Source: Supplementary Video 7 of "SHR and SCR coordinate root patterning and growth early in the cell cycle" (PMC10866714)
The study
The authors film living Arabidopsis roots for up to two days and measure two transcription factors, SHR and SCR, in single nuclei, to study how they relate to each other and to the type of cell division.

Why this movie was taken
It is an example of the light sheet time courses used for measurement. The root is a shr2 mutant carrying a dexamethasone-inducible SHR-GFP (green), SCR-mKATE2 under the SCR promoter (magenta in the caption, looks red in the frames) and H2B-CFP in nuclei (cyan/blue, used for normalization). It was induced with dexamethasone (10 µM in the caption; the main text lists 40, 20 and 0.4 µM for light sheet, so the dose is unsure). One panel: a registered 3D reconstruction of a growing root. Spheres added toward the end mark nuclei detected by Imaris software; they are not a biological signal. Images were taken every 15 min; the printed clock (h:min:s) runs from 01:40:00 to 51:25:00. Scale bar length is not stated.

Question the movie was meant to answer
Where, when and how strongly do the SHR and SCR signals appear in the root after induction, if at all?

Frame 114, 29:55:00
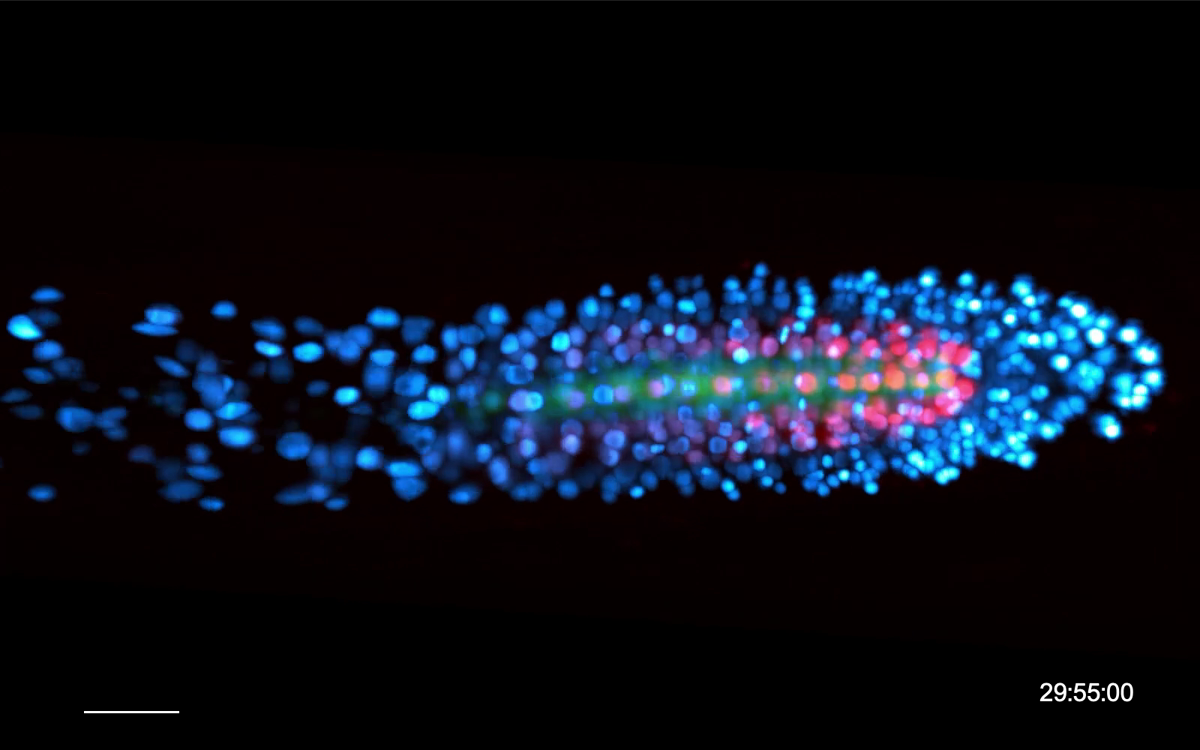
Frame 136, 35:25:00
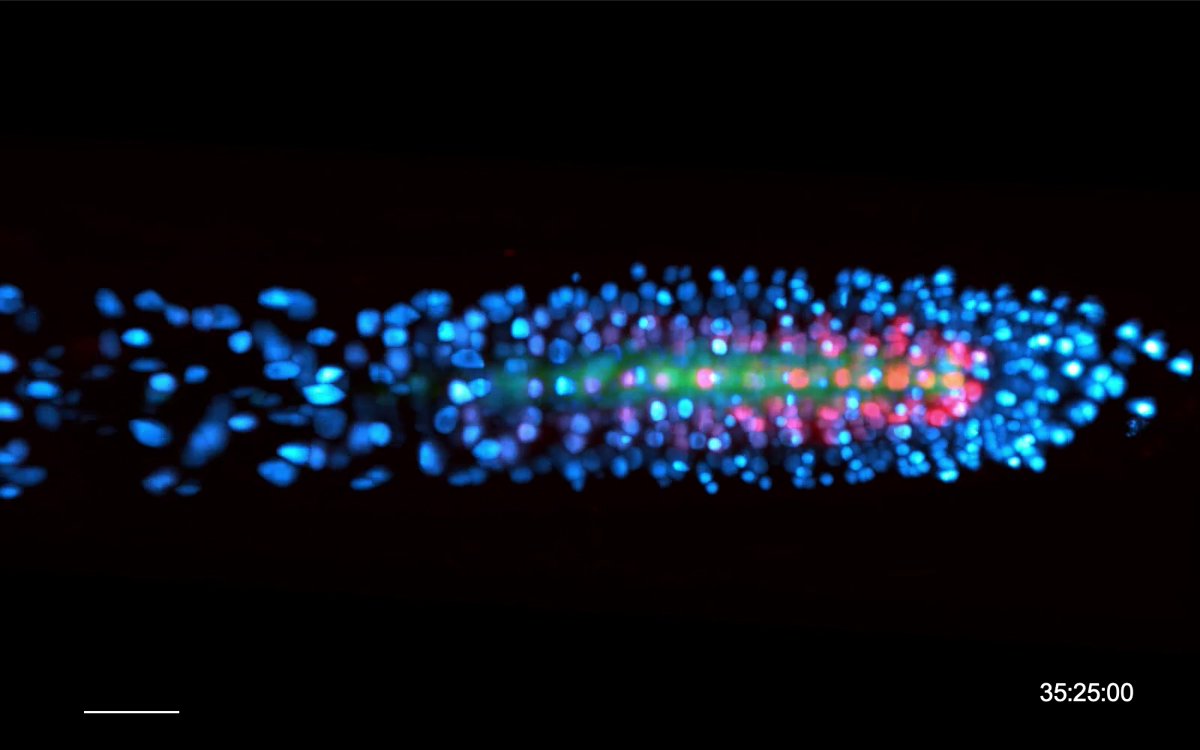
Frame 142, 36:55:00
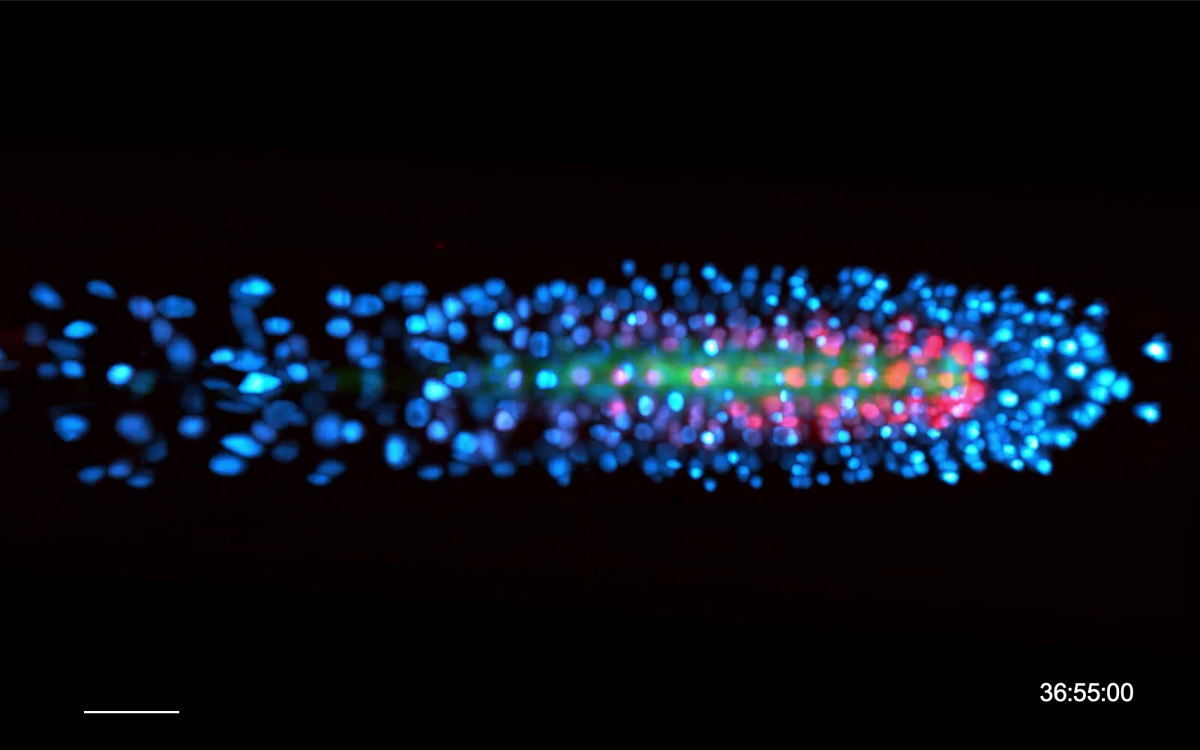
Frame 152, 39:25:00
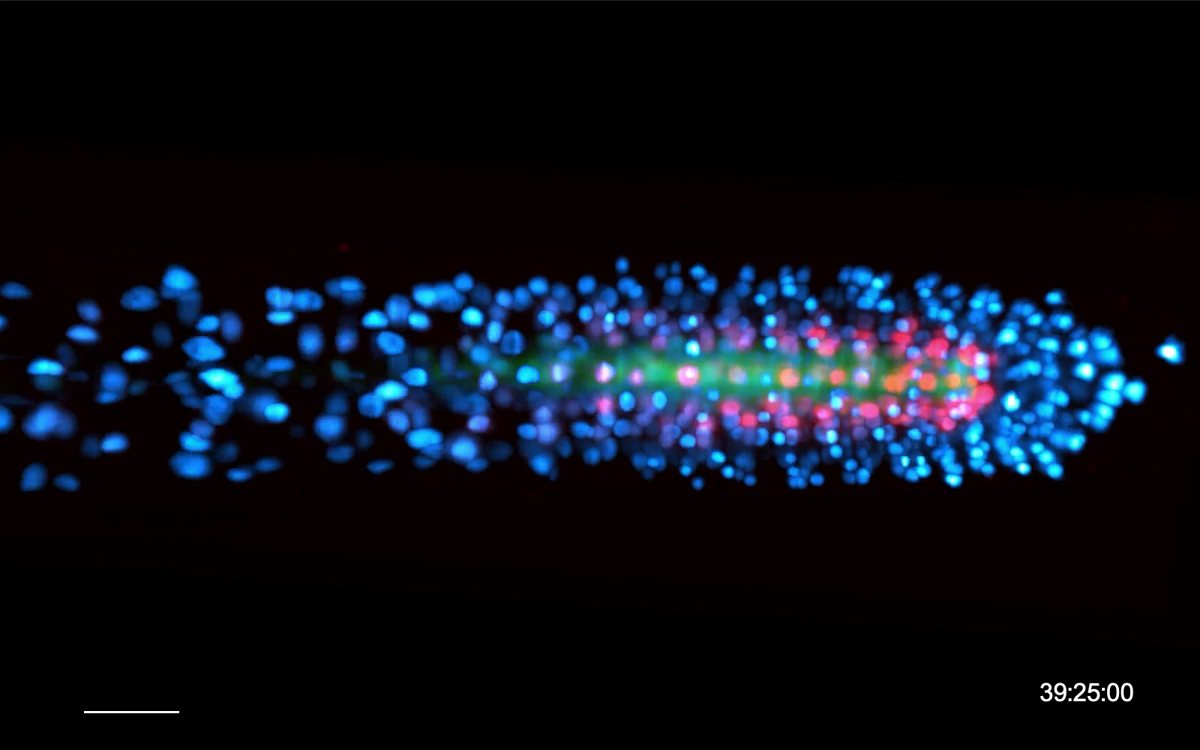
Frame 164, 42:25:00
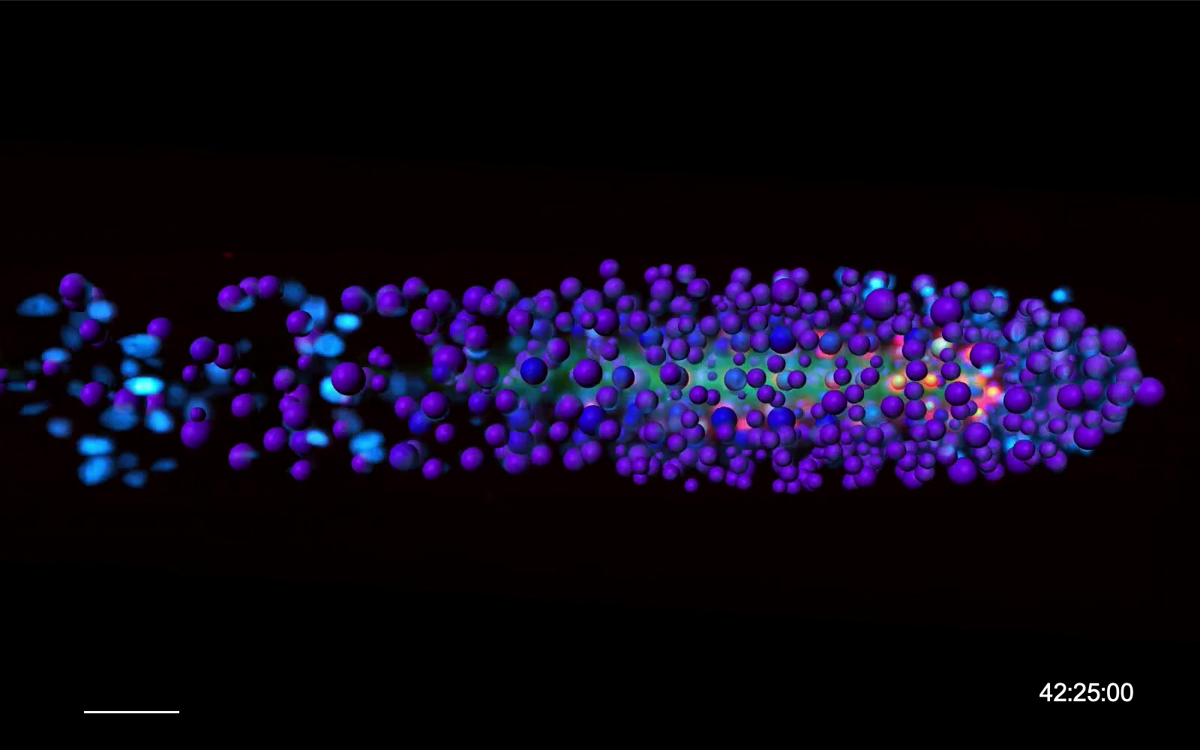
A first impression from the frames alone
SCR stops rising and slips near the niche while it keeps filling in shootward. Seen: SCR-mKATE2 around the niche levels off from about 30 h and falls slightly, while the strongly labelled region along the flanks extends shootward and SHR-GFP in the stele still rises until about 36 h. Inference: niche cells may have reached a balance, may have dampened SCR (negative regulation or dilution by division), or may be losing it from outer daughters, while older cells respond late. Meristem nuclei hardly shift, so transport of labelled cells alone is unlikely to explain the whole extension. Pixel saturation and bleaching could mimic a plateau.

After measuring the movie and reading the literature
SCR plateau near niche; outer daughter cells dim
In one root, SCR around the stem cells levels off and slips by about a tenth while cells farther up brighten later; just above the stem cells the loss lies on the outer side, where new outer daughters dim and inner ones stay red, but the drop right at the stem cells remains unexplained.

The pattern is real in the pixels of one root. Around the niche, SCR rises to about frames 117-124 and then falls 12-20% by frame 154, while the zone 260-340 px shootward still rises and SHR-GFP in the proximal stele climbs to about frame 145. The printed time is stretched: 17 repeated frames advance the clock, and the 183 unique frames match Video 8, so this is the same root and '30 h' is nearer 27 h. There is no independent replicate.

Two limits come first. Many distal nuclei are clipped by the display. And whole-zone H2B-CFP falls along with SCR near the niche, so the authors' kind of ratio, applied crudely, shows no slip. But in SCR-positive pixels of the most distal 40 px of Video 8, H2B hardly changes while SCR falls, so optics does not plainly explain that part.

The median section shows what the 3D view hides. Ground-tissue cells divide side by side from about frame 86, both daughters start red, and the outer one fades. Outer relative to inner SCR falls in 17 of 22 one-to-one pairs, and in 10 of 10 followed for at least 20 frames. On the flank 40-130 px above the edge, the outer side loses about 29% while the inner side gains about 6%, enough to account for the fall there. This fits new cortex losing SCR and new endodermis keeping it, which is established knowledge; fate and the route of SCR loss were not tested.

It does not account for the niche itself. The distal 40 px fall by 22% in Video 8, and the 0-60 px zone by about 10% in Video 7; distal pairs are only 3 of 6. Section drift, focus, or real damping remain open. I therefore withdraw the wider claim that outer daughters explain most of the niche slip.

The shootward extension is mixed. Seven of 14 tracked nuclei at 180-260 px gain over 15%, 3 lose over 15%, and nuclei also move 20-57 px away from the niche. Carriage contributes more than the reader thought.

The source plots SCR/H2B rising and nearly levelling to 35 h, and Fig. 2c displays the change from two red daughters to chiefly the inner one. I found neither the slip nor daughter kinetics described in what I read. Verdict: a real but mostly ordinary pattern, with one small unexplained remainder at the niche. Unclipped single-nucleus data from several roots, followed past formative division with QC and initials separated, would settle it.

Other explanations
1) Bleaching, focus, section drift or clipping as the main cause of the slip (about 30% for the most distal zone, 15% for the flank). For: H2B of whole distal zones falls about 18% in Video 7; SCR piles up at R 235-245; Video 8 is one section whose QC shape changes. Against: H2B in distal SCR+ pixels of Video 8 hardly changes; outer and inner sides at one level diverge.
2) Damping of SCR in niche cells (about 15%). For: distal raw fall, -10% in Video 7 and -22% in Video 8, SHR flat there, H2B in SCR+ pixels of Video 8 nearly steady. Against: zone SCR/H2B in Video 7 does not fall; 10 of 11 tracked nuclei at 0-60 px do not lose >15%, though 8 of the 11 are clipped; authors' H2B-normalised averages show no fall to 35 h. Not excluded.
3) Dilution by division: would lower both daughters; inner falls >15% in only 2 of 22 pairs. Not the main cause on the flank.
4) Only carried cells extend the zone: 7 of 14 nuclei at 180-260 px gain >15%, so not the whole; but carriage of 20-57 px is real and its share is not separated.
5) Acquisition jump at frames 100-101: real, but before the window.

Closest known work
Nearest: PMC10866714 (opened; the source). Same: SCR rise and near-plateau; Fig. 2c displays the outer/inner outcome. Left as new: only a rough time course of the outer-side loss, and an unexplained distal slip, in one root. PMC4946880 (opened passages): SHR-SCR activates SCR, SCR autoactivates, model approaching steady state; no daughter time course. PMC8513229 (opened passages): review of SHR/SCR/JKD and ground-tissue division; no time course. PMC12640907 (opened passages): SHR/SCR dose and formative division; nothing on the slip. PMC3841101 (not opened; a search hit for its correction, PMC4203484, lists SCR domain as QC, ground tissue stem cells and endodermis). Restriction of SCR to endodermis after this division is established knowledge.

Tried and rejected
First script failed; a check was an incomplete script with no output. Zone 95th percentiles dropped for clipping. Video 8 first taken as a replicate, then found to be the same root. The 11-of-11 pair count replaced by one-to-one pairs. The claim that outer daughters explain most of the niche slip was narrowed to the flank after a check. Video 11 sum contaminated by a label; bleach control from unlabelled nuclei uninformative because blue is near clipping. Frames after 154 not used: spheres hide the signal.

